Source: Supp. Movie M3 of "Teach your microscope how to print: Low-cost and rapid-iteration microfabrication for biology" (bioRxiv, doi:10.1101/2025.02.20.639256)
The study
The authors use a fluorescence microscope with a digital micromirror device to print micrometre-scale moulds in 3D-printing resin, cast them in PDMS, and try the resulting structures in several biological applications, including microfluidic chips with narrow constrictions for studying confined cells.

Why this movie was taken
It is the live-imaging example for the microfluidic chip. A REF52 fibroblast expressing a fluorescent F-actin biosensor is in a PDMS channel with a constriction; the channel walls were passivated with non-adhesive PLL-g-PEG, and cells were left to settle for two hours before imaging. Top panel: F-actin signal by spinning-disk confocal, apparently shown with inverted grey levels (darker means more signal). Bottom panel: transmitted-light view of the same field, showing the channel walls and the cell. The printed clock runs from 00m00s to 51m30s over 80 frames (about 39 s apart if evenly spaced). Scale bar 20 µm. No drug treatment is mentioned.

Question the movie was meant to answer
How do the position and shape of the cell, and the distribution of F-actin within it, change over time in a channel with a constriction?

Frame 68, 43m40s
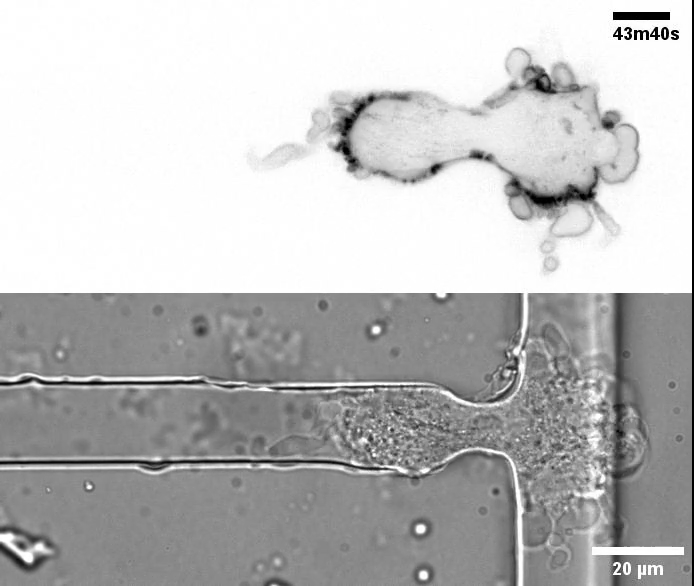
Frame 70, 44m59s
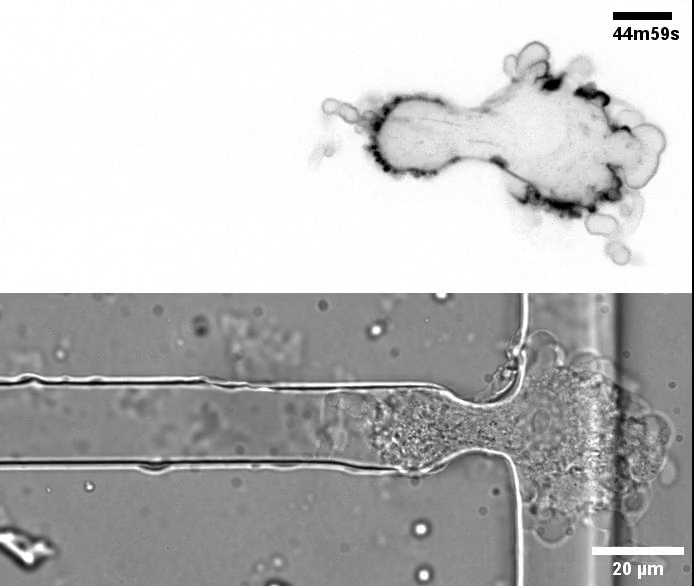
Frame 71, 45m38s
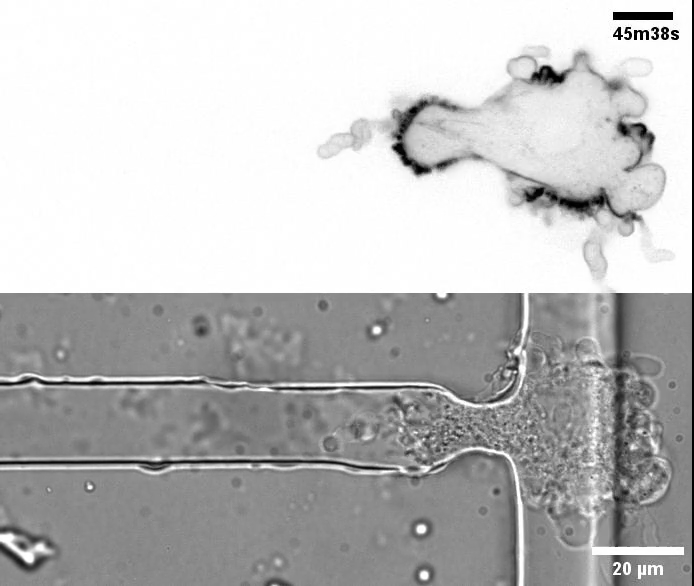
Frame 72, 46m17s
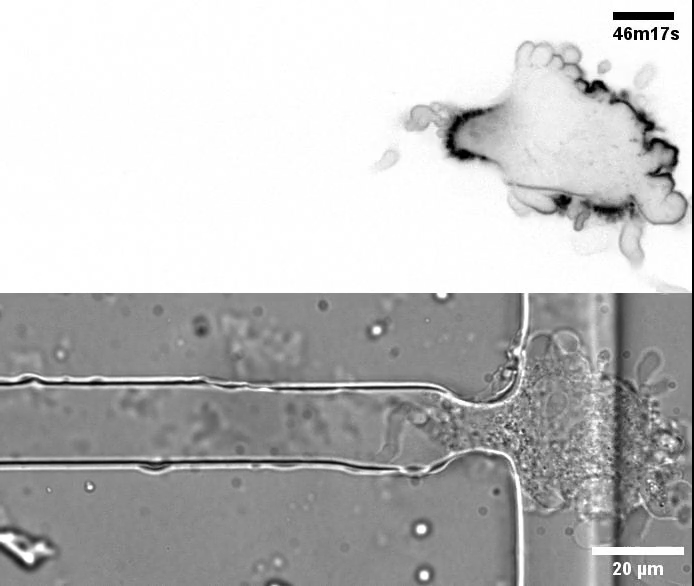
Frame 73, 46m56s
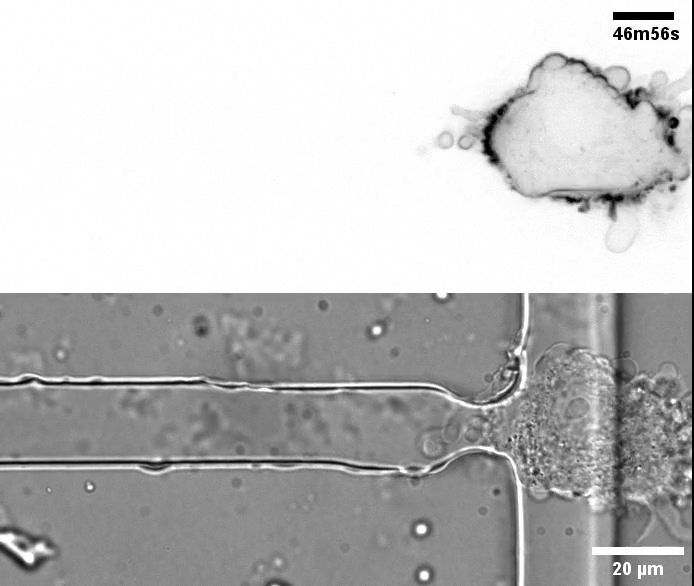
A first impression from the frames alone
A height step, not only contraction or flow, may pull the cell out of the neck and stop it just beyond the line. Seen: from about frames 66-70, blebs and then granular cytoplasm cross the apparent far edge of the cross-channel, and the rear accelerates over the same period. At frame 75 the cell still straddles this line. At frame 76, after a jump of about 26 µm, its profile lies essentially all beyond the line, and by frames 77-80 its trailing edge sits beside the line and nearly stops. Known: a tense, non-adhering droplet in a gap that gets taller is pushed toward the taller side, and the driving force ends once it has fully crossed. Inference: cortical tension plus a step to a deeper channel could explain the late acceleration, the jump after the neck was empty and the stop, without needing an external flow pulse. The notes argued only that contraction against the neck was impossible by then and did not consider contraction against the step. The sideways movement along the cross-channel is not obviously explained by a step, so flow remains a serious alternative.

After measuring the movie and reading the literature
A cell leaps past a likely channel step
In one movie of one fibroblast leaving a narrow channel, the cell jumps across a line that is probably the edge of a deeper supply channel and its rear then stays beside that line; a passive slide into roomier space fits, but neither depth nor fluid flow was measured, and the cell had begun to speed up before its body crossed the line.

The tests that would decide this finding cannot be run on the files: channel depth on each side of the line, flow in the medium, a uniform-height chip and loss of contractility. There is 1 cell and 1 jump, and 0 of 3 other movies can test it.

What is seen: a blebbing REF52 fibroblast in a passivated channel empties its upstream lobe through the neck, crosses a broad line and jumps. The rear moves 22 µm in one 39 s interval, or 25.7 µm with rear blebs, while the channel image is still to within 1.3 px in x. For the next four frames the rear stays within about 3 µm, although much of the cell is outside the picture.

What is inferred: that the line is a step. The paper prints taller supply regions and sketches a cell coming out from under one, so this is likely. But the chip in Fig. 4E is 'a different chip design' with no stated depth, and my two depth tests in the pixels gave a confounded result opposite to expectation and a null.

Whether a step pulls the cell is untested. It did not start the acceleration: upstream loss rose from about 5 to 30 µm² per frame by frames 61-67, with at most 5 µm² of body beyond the line. Emptying through the neck into the wider strip is enough there. Later, with the upstream area at 24 and then 0 µm², the strip still emptied from 798 to 651 to 100 µm² (derived), so something besides the neck acted. A confinement difference would do this and would cease after crossing.

Against it, the rear slowed to 2 µm/min at frames 73-74, and strip loss went 124, 72, 147, 551 µm² per frame, not a steady rise. Rear blebs were still in the neck and may have held it. Beyond the line the cell kept a long, flat side and did not visibly round up.

A flow pulse is the main rival. Cells were loaded by suction from an inlet drop and the syringe was then removed, so a residual head might act when the plug opened. Sustained flow is unlikely, since the rear then drifted slightly back; a short pulse remains possible.

Fig. 4E shows the stages before and after, called migration in the paper. The nearest opened work is oil at a shallow-to-deep edge and drops ejected from a wedge. The physics is known; only its use for a living cell would be new, and one cell does not establish it.

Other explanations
1. Pulse of flow when the plug opens (about 30%). For: cells were drawn in by suction, the syringe was removed and a drop had been placed in the inlet, so a residual head is plausible (inference). The jump comes as the rear leaves the neck mouth. Against: for four frames after it (about 2.6 min) the rear stays and drifts slightly back, so sustained flow is unlikely if the cell does not adhere (adhesion untested). A short pulse is not excluded.
2. Contraction through the neck and width change at equal height (about 10%). For: explains the acceleration before crossing. Against: the strip empties after the upstream lobe is gone.
3. Active bleb motion or release of a rear bleb held in the neck (about 10%). For: rear blebs sit in the neck at f73-75, which would explain pause then jump. Against: does not explain the rear resting at the line. It may act together with a step.
4. Stage shift, repeated frame or splice: rejected (under 1%).

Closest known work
Nearest opened: PMC6534564, oil driven over a shallow plateau into a deeper channel, with curvature and Laplace pressure controlling the event. Same: shallow-to-deep edge and tension physics. Differs: oil, applied feed pressure, droplet break-up. What is left as new is only the possible application to one whole living cell, which is untested.
PMC11857107 (opened): step emulsification from shallow nozzles into a deeper cavity; not cells.
PMC8683412 (opened): non-wetting drops ejected from a wedge by a capillary pressure gradient; large inertial water drops.
PMC8423822 (opened): blebbing melanoma cells in 8 µm channels move faster without adhesion; no height step in the passages read.
PMC12019219 (abstract only): directed motion of confined cells without focal adhesions, through friction.
PMC4148660 (abstract only): confined mitotic cell shapes tested against Laplace's law.
Renkawitz 2019: seen only as a citation in PMC9271085, not opened.

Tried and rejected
- Depth from interior F-actin: I expected lower signal in deeper space; medians were higher beyond the line (about 51-58 at f72-73, 48-52 at f74-75) than in the strip (26-32). Against the expectation, but confounded by the nucleus and the cortex-rich front.
- Depth from mismatch of transmitted and F-actin outlines: no usable difference; blebs dominate.
- Cross-correlation for lateral motion: unstable shifts of 93 and 102 px, rejected.
- Tracers: temporal variance in cell-free areas showed no identifiable moving particle; coarse and without a positive control, so it does not exclude flow.
- Area beyond the line against rear speed: not used, since area lost upstream must appear downstream.
- My first draft said strip drainage accelerates steadily. Adding f72 shows it does not (losses 124, 72, 147, 551 µm²/frame), so that claim is withdrawn.
- Ten searches found no cell at a height step; title and abstract matching only.

